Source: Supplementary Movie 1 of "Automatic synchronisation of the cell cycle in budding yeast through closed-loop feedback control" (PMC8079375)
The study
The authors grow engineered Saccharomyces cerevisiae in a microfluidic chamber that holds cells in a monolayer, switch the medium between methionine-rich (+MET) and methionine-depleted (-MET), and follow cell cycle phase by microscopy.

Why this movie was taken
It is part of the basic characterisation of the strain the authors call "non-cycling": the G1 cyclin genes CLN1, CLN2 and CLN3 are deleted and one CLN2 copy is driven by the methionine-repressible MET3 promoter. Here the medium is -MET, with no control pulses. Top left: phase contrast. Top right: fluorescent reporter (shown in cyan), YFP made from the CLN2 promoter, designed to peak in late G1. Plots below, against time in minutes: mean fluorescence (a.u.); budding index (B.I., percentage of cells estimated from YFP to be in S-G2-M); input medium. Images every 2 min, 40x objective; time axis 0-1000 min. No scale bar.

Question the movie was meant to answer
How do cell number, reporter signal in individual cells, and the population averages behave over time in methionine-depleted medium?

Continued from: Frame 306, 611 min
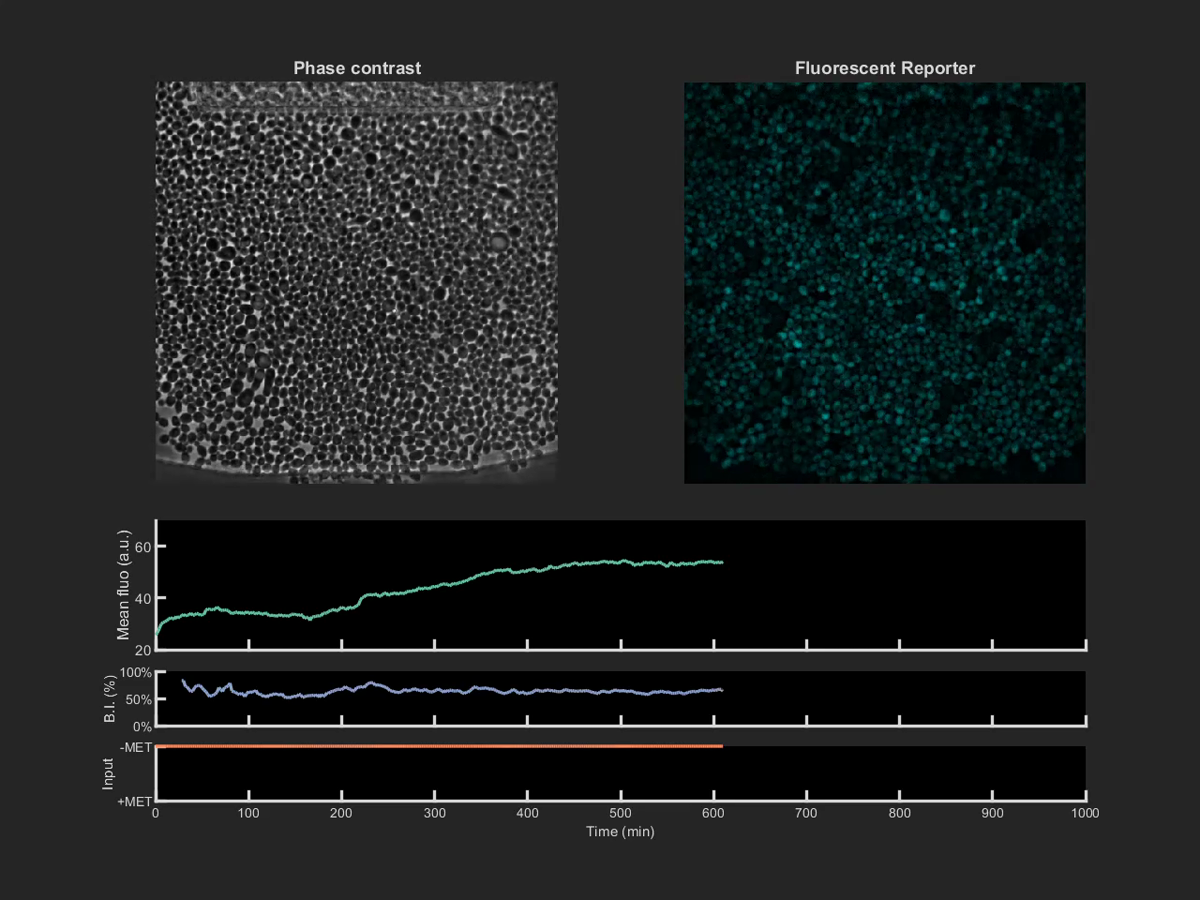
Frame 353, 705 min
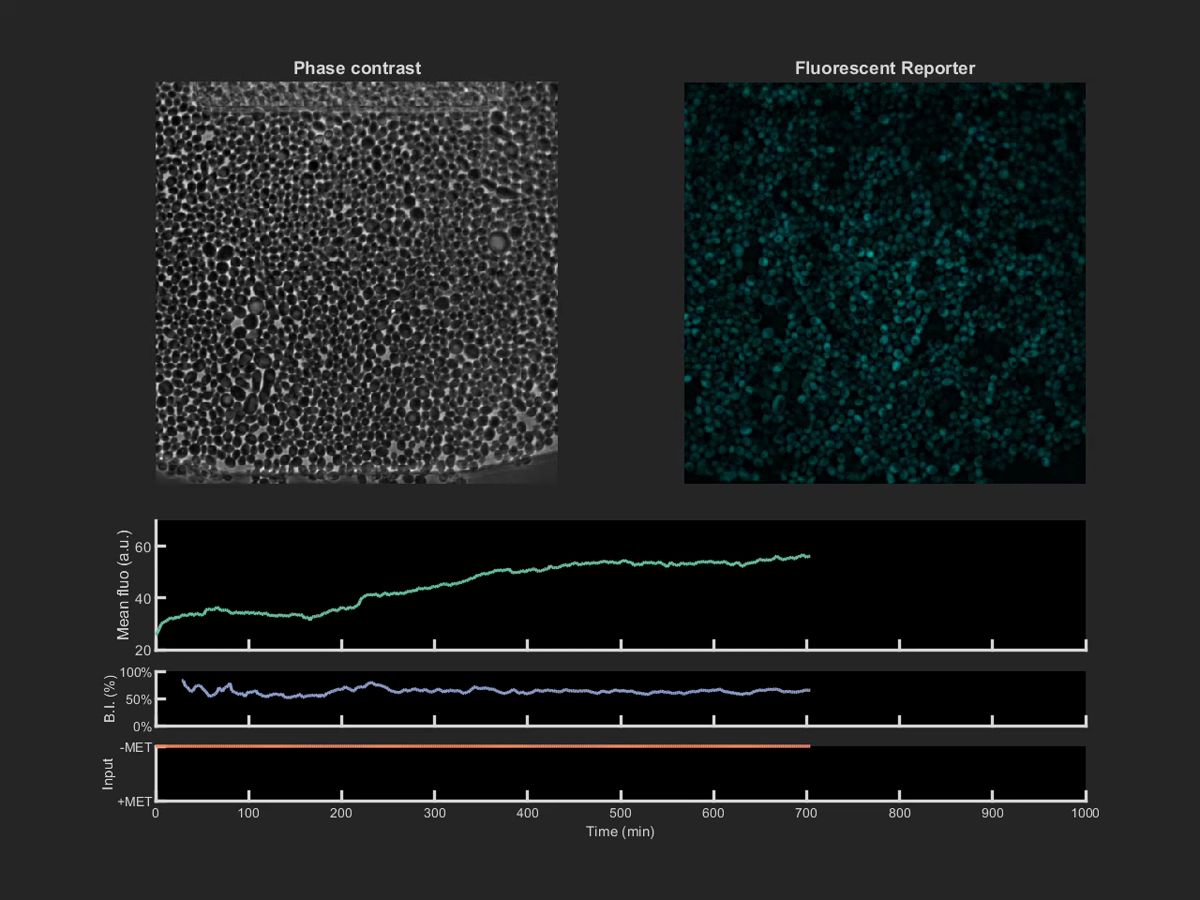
Constant Cln2 keeps the population growing, now with no free ground left: cells fill both lower corners and pack against the curved chamber boundary by about 657 min. More cells lie beyond that boundary, so growth is probably being balanced by cells squeezed out, and the visible crowd no longer measures proliferation.

CLN2 promoter activity stays a mosaic. Mean YFP dips to about 53 near 630 min, then climbs to about 56, so the plateau I described was not final. Budding index falls from about 66 to near 60% and recovers, ending where it began, so a larger S-G2-M share does not explain the rise. More YFP per cell, or light from tighter packing, is possible.

A second large round cell, above the long-budded cells at lower left, develops a pale centre by about 627-643 min, and gaps open around that group. Some large cells there show YFP as a ring around a dark centre, as expected if a swollen vacuole excludes it, so a pale centre alone need not mean death. The pale-centred cell on the right is YFP-dark but still widening, by about 15%, so it is probably alive and held before Start. These rare cells do not visibly slow the population.

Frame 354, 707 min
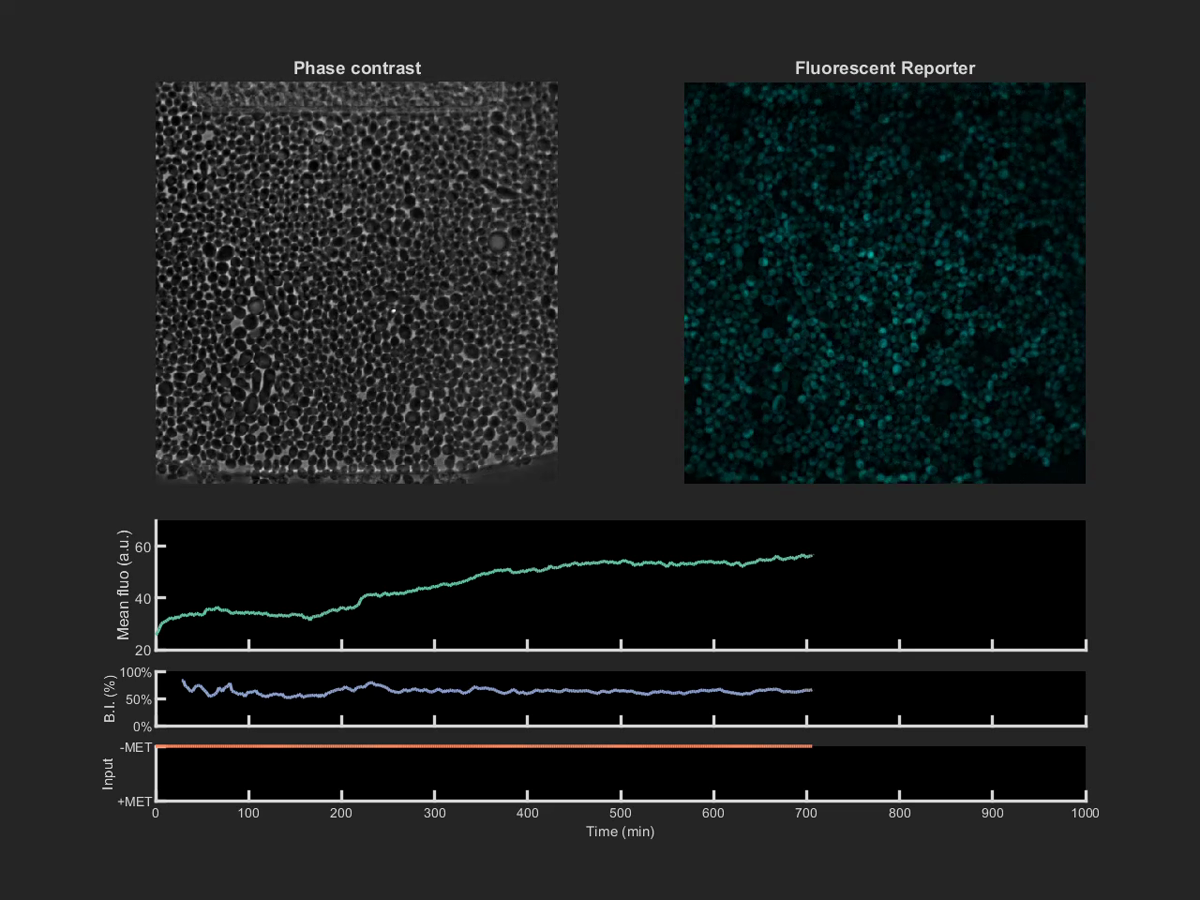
The packed population does not visibly change over these two minutes, about a fortieth of the estimated cycle and too short for bud growth or a division to show at this scale. Cells keep the same neighbours throughout the sheet, so any growth pressure is being absorbed without a sudden slip. The long-budded cells at lower left, the gaps around them and both pale-centred round cells also stay as they were, which cannot separate arrest from death over so short a time.

CLN2 promoter activity remains the same mosaic of bright and dim neighbours. Mean YFP holds near 56 and budding index near 65%, so neither suggests a shared phase or a G1 arrest from crowding. The cells look slightly darker in phase contrast, but this is probably display rescaling as a small speck brightens, not a change in cell density or content.

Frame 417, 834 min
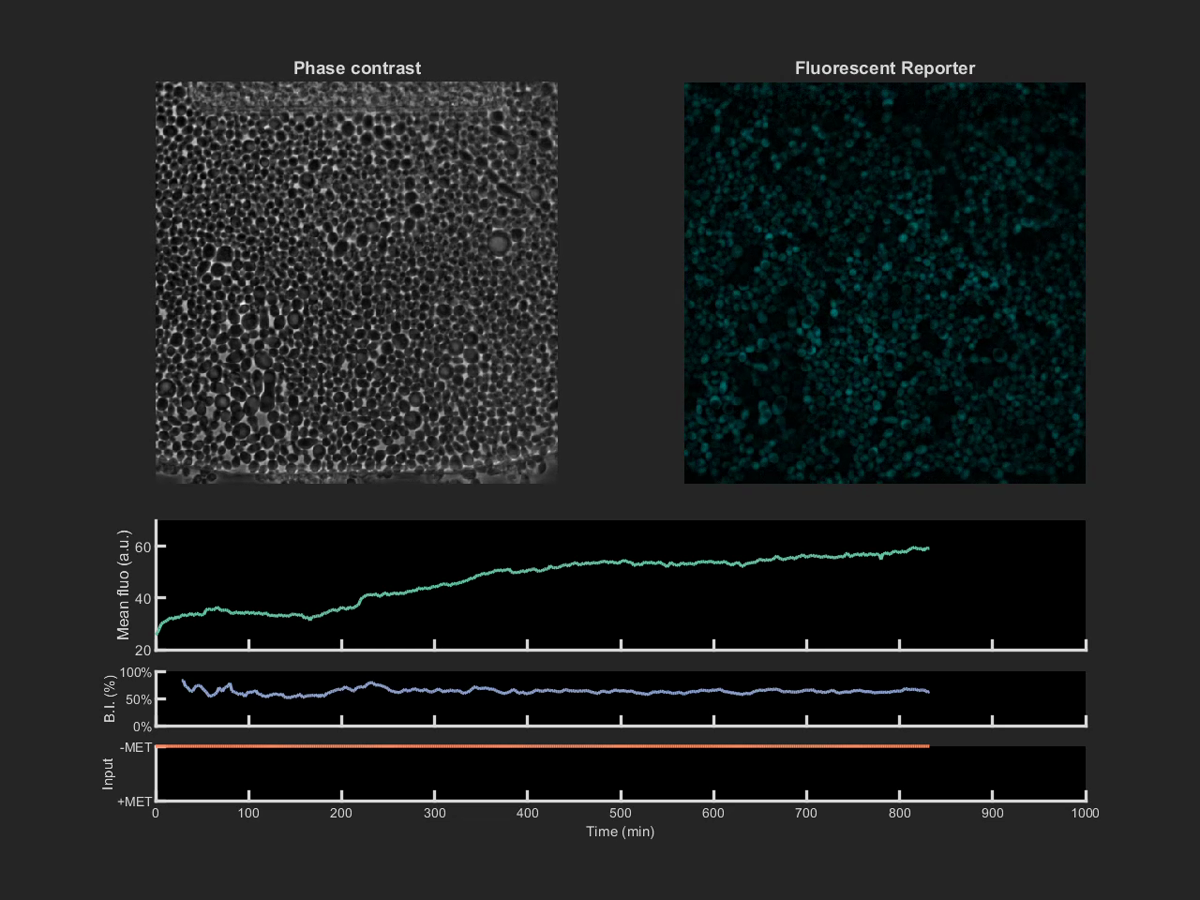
Constant Cln2 still sustains turnover in the full chamber. Over about one and a half estimated cycles, neighbours reshuffle and cells pack the lower-right strip beyond the boundary, which was largely empty at 707 min. Continued division with overflow fits this best.

A minority of cells is faring differently, and in more than one way. The pale cell above the long-budded cells at lower left shrinks from about 765 min and has collapsed to grainy remnants by 834 min, beside a neighbour that turned bright and grainy by about 720 min; these two have probably died. More large round cells with pale centres now sit among widened gaps at lower left, with a few elsewhere. Many lie in YFP-dark patches, and the one on the right still widens slightly, which fits cells that keep growing while failing Start. Ageing mothers are also possible.

CLN2 promoter activity stays a shifting mosaic. Mean YFP rises from about 56 to 59, apart from a brief dip near 780 min, too quick to be biological. Budding index stays around 60-69%, so neither synchrony nor a larger S-G2-M share explains that rise; the image looks dimmer, probably through display scaling.

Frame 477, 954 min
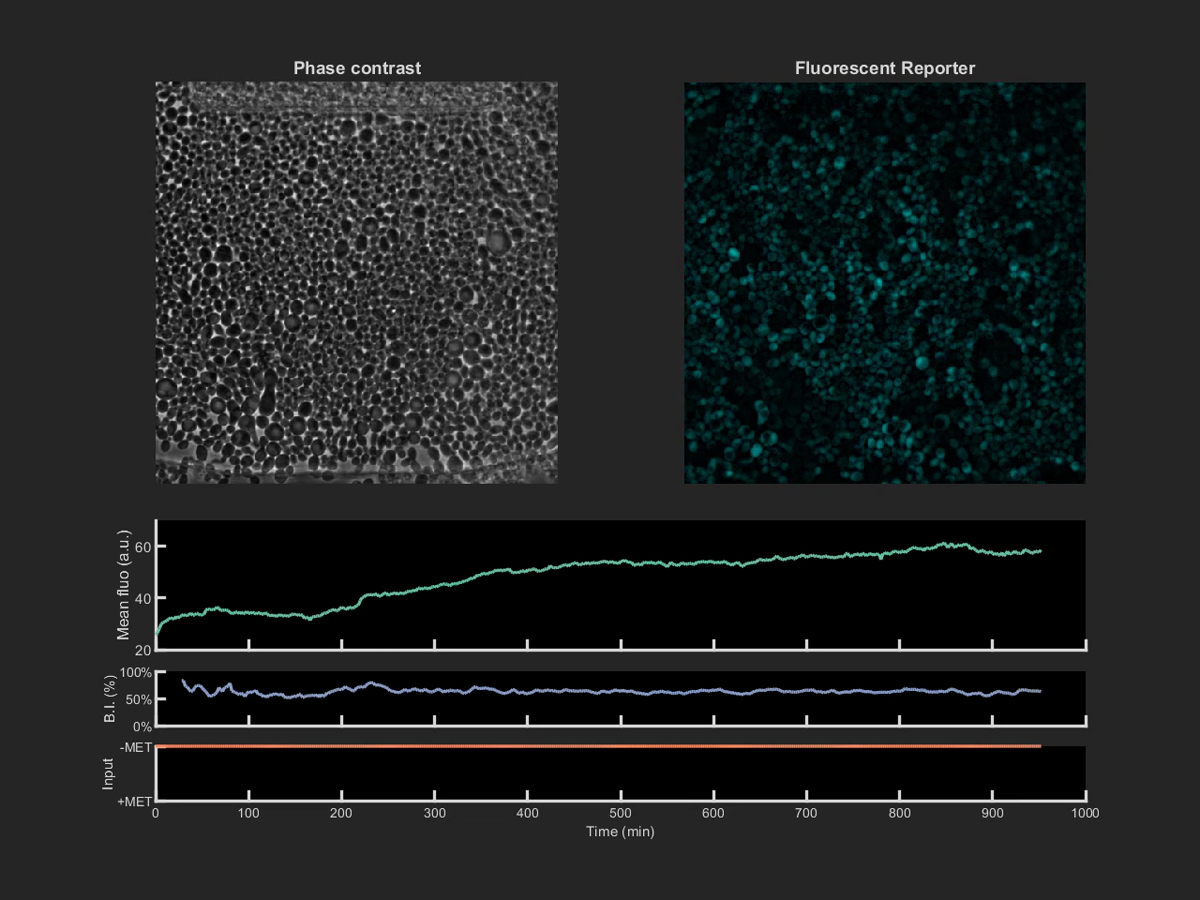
Constant Cln2 still supports growth and cell exchange, but the abnormal minority is becoming more conspicuous. Neighbours keep reshuffling through about one and a half estimated cycles, while open strips appear along the lower boundary, clearest at the left corner. Cells there have probably been expelled or washed out faster than growth refills the space.

At lower right, a YFP-dark patch widens from about 894 min where phase contrast shows several large, round, unbudded cells with pale centres. One of them widens by about a tenth between 840 and 937 min, so these are more likely enlarging without firing the CLN2 promoter than dying. A grainy cell just above the patch, by contrast, is probably dead or dying. Similar large cells persist at lower left, some very bright with YFP, so not all share one state. The pale-centred cell on the right stays YFP-dark and is now little larger than at 834 min.

Elsewhere the promoter mosaic continues, with scattered bright cells beside dim ones. Mean YFP peaks near 61 around 850-870 min, falls to about 57, then reaches 58, so its late rise was not sustained. Dark patches and lost cells could contribute to the fall. Budding index ranges over about 56-68%, which argues against strong synchrony or widespread G1 arrest.

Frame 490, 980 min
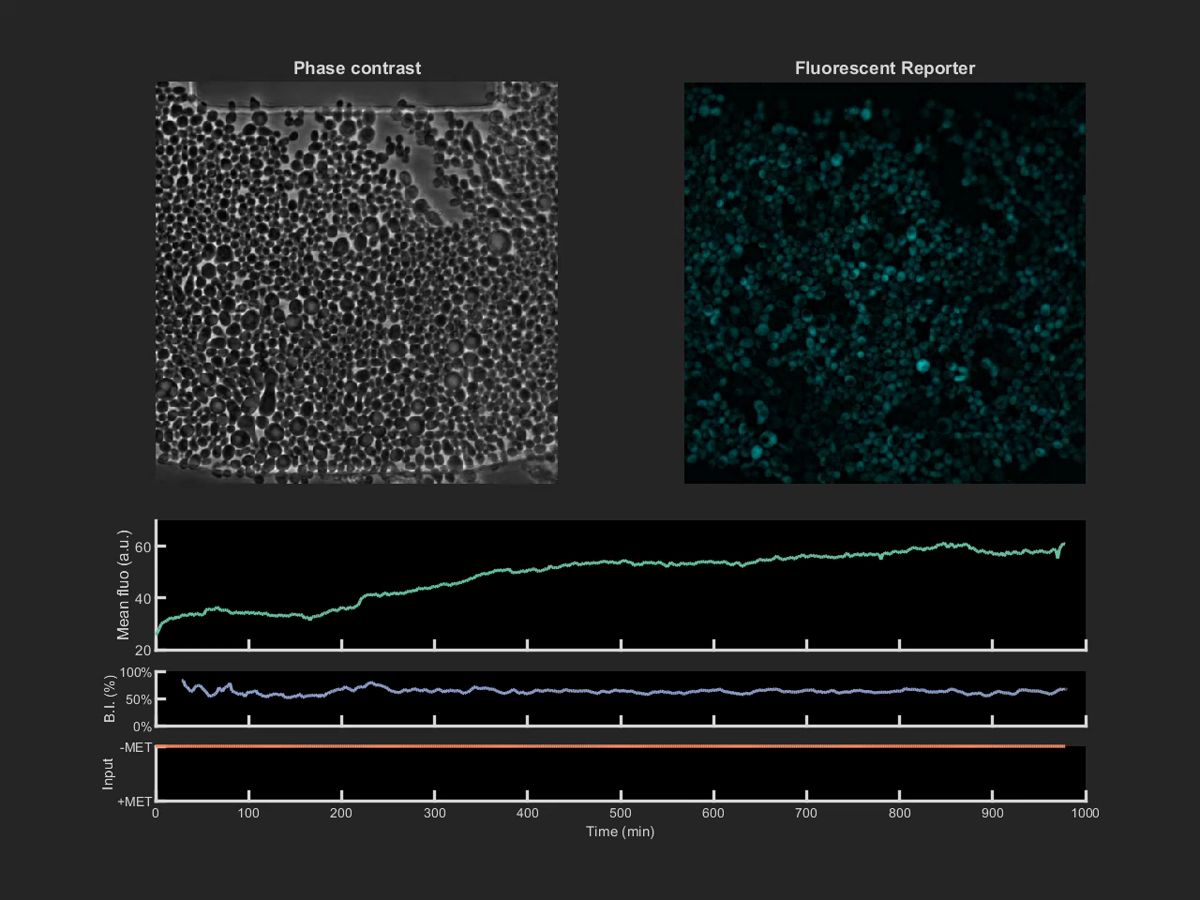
The crowded layer suddenly loses cells at both open edges. Between 968 and 970 min, the out-of-focus mass beyond the upper edge disappears, a notch opens below it, and cells beyond the lower-right boundary clear in the same step. The upper opening extends to the right by 974 min and deepens, then partly closes by 980 min as neighbouring cells shift in, leaving an oblique cleft. Such rapid clearance fits cells being washed out; death or slower division could not empty it in minutes. Clearing at opposite ends at once points to a flow disturbance as the trigger, though built-up growth pressure probably helped cells out once the outside plug was gone.

Packing loosens elsewhere, yet the open strip along the lower boundary largely closes, probably as existing cells slide into it.

The CLN2 promoter mosaic persists among the remaining cells. Mean YFP dips to about 56 near 970 min, then jumps to 61. A changed set of measured cells or refocusing explains this better than synchronous promoter firing. Budding index rises from about 60 to 68%, no more than earlier fluctuations, so the cells show no clear common phase.

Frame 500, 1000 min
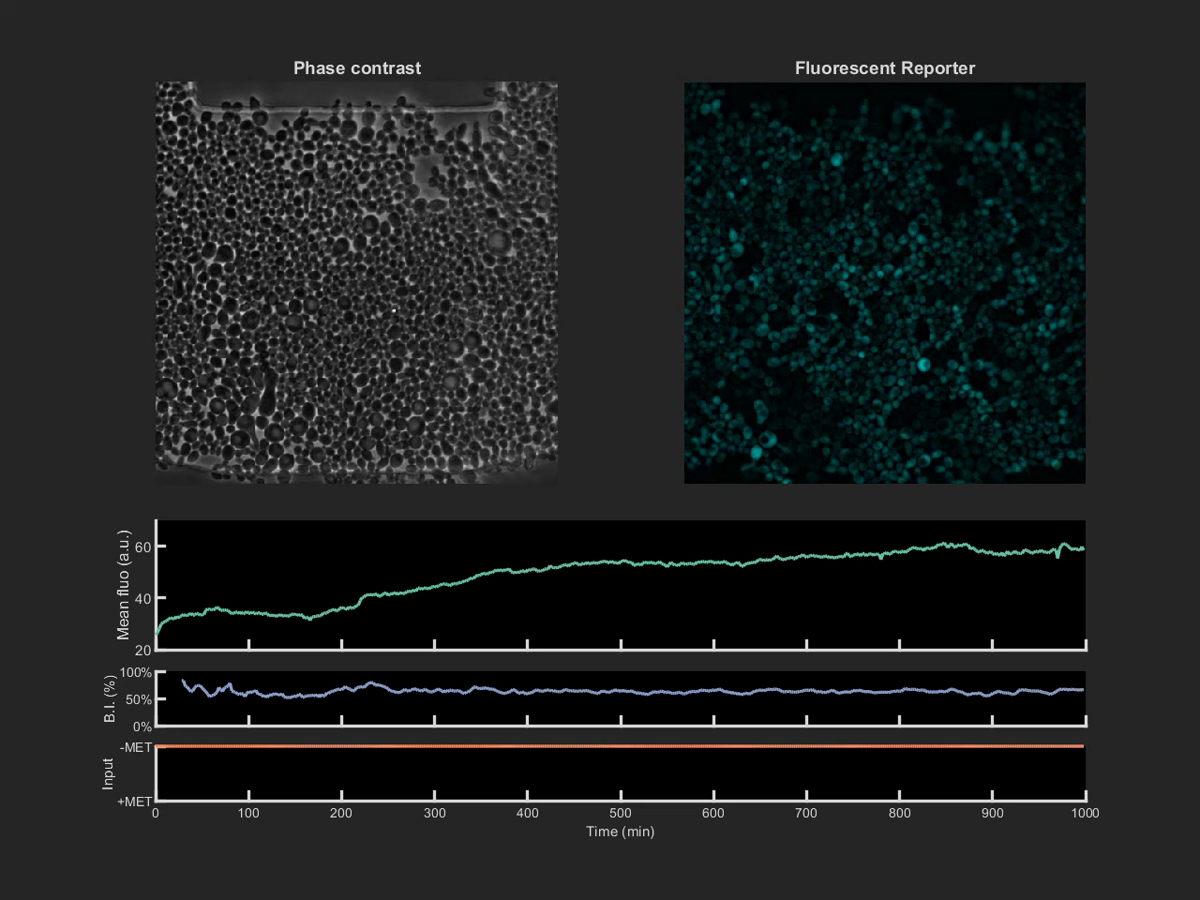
The crowded population is refilling the space it lost, so the clearance at about 970 min removed cells without stopping growth. Cells close in on the oblique cleft from its edges, reducing it to a small pocket by 1000 min, and thin the open strip below the upper edge. Because this takes only about a quarter of the estimated cycle, expansion of the whole layer and sliding of existing cells probably contribute more than local divisions. A narrow gap reopens at the lower left boundary, suggesting cells are still being shifted or lost there. The large pale-centred cell on the right remains unbudded and YFP-dark, as expected of a long block before Start.

CLN2 promoter activity is still a mosaic. Mean YFP eases from about 61 to 59, so the earlier jump was largely transient, and budding index stays near 67%. Over the whole movie, constant Cln2 sustains proliferation until the chamber fills, while individual promoter pulses largely cancel in the budding index. Mean YFP more than doubles without a matching budding-index rise, so its drift probably reflects expression level or crowding more than cycle phase.

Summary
In these yeast, Cln2 from the MET3 promoter is the only G1 cyclin source, so methionine-depleted medium should keep Cln2-Cdk1 available and let each cell pass Start without waiting for an external signal. The CLN2-promoter YFP still reports each cell's own late-G1 activity. Sparse, mostly round cells at 0 min bud repeatedly, carry elongated buds by 172 min and form separate colonies by 253 min. Until about 340 min, YFP in small groups of related cells mostly peaks every 75-105 min, each group at its own times, although individual cells were not tracked. Colonies merge from about 377 min, the central space closes by 537 min and the chamber is packed by about 657 min. Growth then probably continues by pushing cells out; space cleared abruptly at about 970 min, probably by a flow disturbance, is largely refilled by 1000 min. Bright and dim neighbours coexist throughout. A minority of large, round, pale-centred cells accumulates late. Some keep growing unbudded and YFP-dark, probably blocked before Start, and at least one collapses, without stopping the population.

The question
Cell number rises until the chamber fills: visible cell bodies go from roughly 60 at 0 min to 270 at 253 min and 445 at 341 min, doubling about every 2 h; after packing, overflow hides proliferation. Individual cells show mixed YFP levels throughout, and groups brighten and fade at different times. Mean YFP climbs from about 26 to 59, while budding index, after early swings between roughly 52 and 83%, stays near 56-72% after about 260 min. In a companion movie of the paper in which the non-cycling strain receives -MET pulses every 150 min, the same readouts swing together, with budding index moving between about 20 and 95%, so the flat traces here are informative. The movie therefore answers clearly that the population proliferates without a strong common phase, although close relatives stay partly in step. It answers individual dynamics only partly, because crowding and display rescaling obscure single traces, and budding index is itself inferred from YFP. Small late ripples leave weak partial synchrony possible. Without a +MET phase in this movie, methionine dependence is not tested here.

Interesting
First, buds elongate by 172-253 min, yet many cells look rounder by 705 min. Early excess Cln2-Cdk1 may prolong tip growth before cells adapt, or crowding may select or reshape them. The change is fairly clear, the cause uncertain. Measuring Cln2 and septin or actin polarity in uncrowded cells held in -MET would help.

Second, some cells seem to fail Start despite -MET. One round cell stays unbudded and YFP-dark while its diameter more than doubles from 377 to 954 min, around a pale centre that is probably vacuole. This resembles other work in which G1-arrested yeast keep enlarging (PMC6386581), and similar pale-centred cells fill the pulsed companion movie. Loss of MET3-driven Cln2, ageing or ploidy change could cause it. Not all share this fate: a pale cell at lower left shrinks and collapses after about 765 min, and a few large cells are very bright. Lineage tracking with Whi5, a Cln2 reporter, DNA and viability markers could separate them.

Third, mean YFP more than doubles without a matching budding-index rise. Higher expression per cell, YFP accumulation or stray light from neighbours could explain this; I am confident only of the mismatch. A constitutive second fluorophore and repeated dilution of the culture would test it.

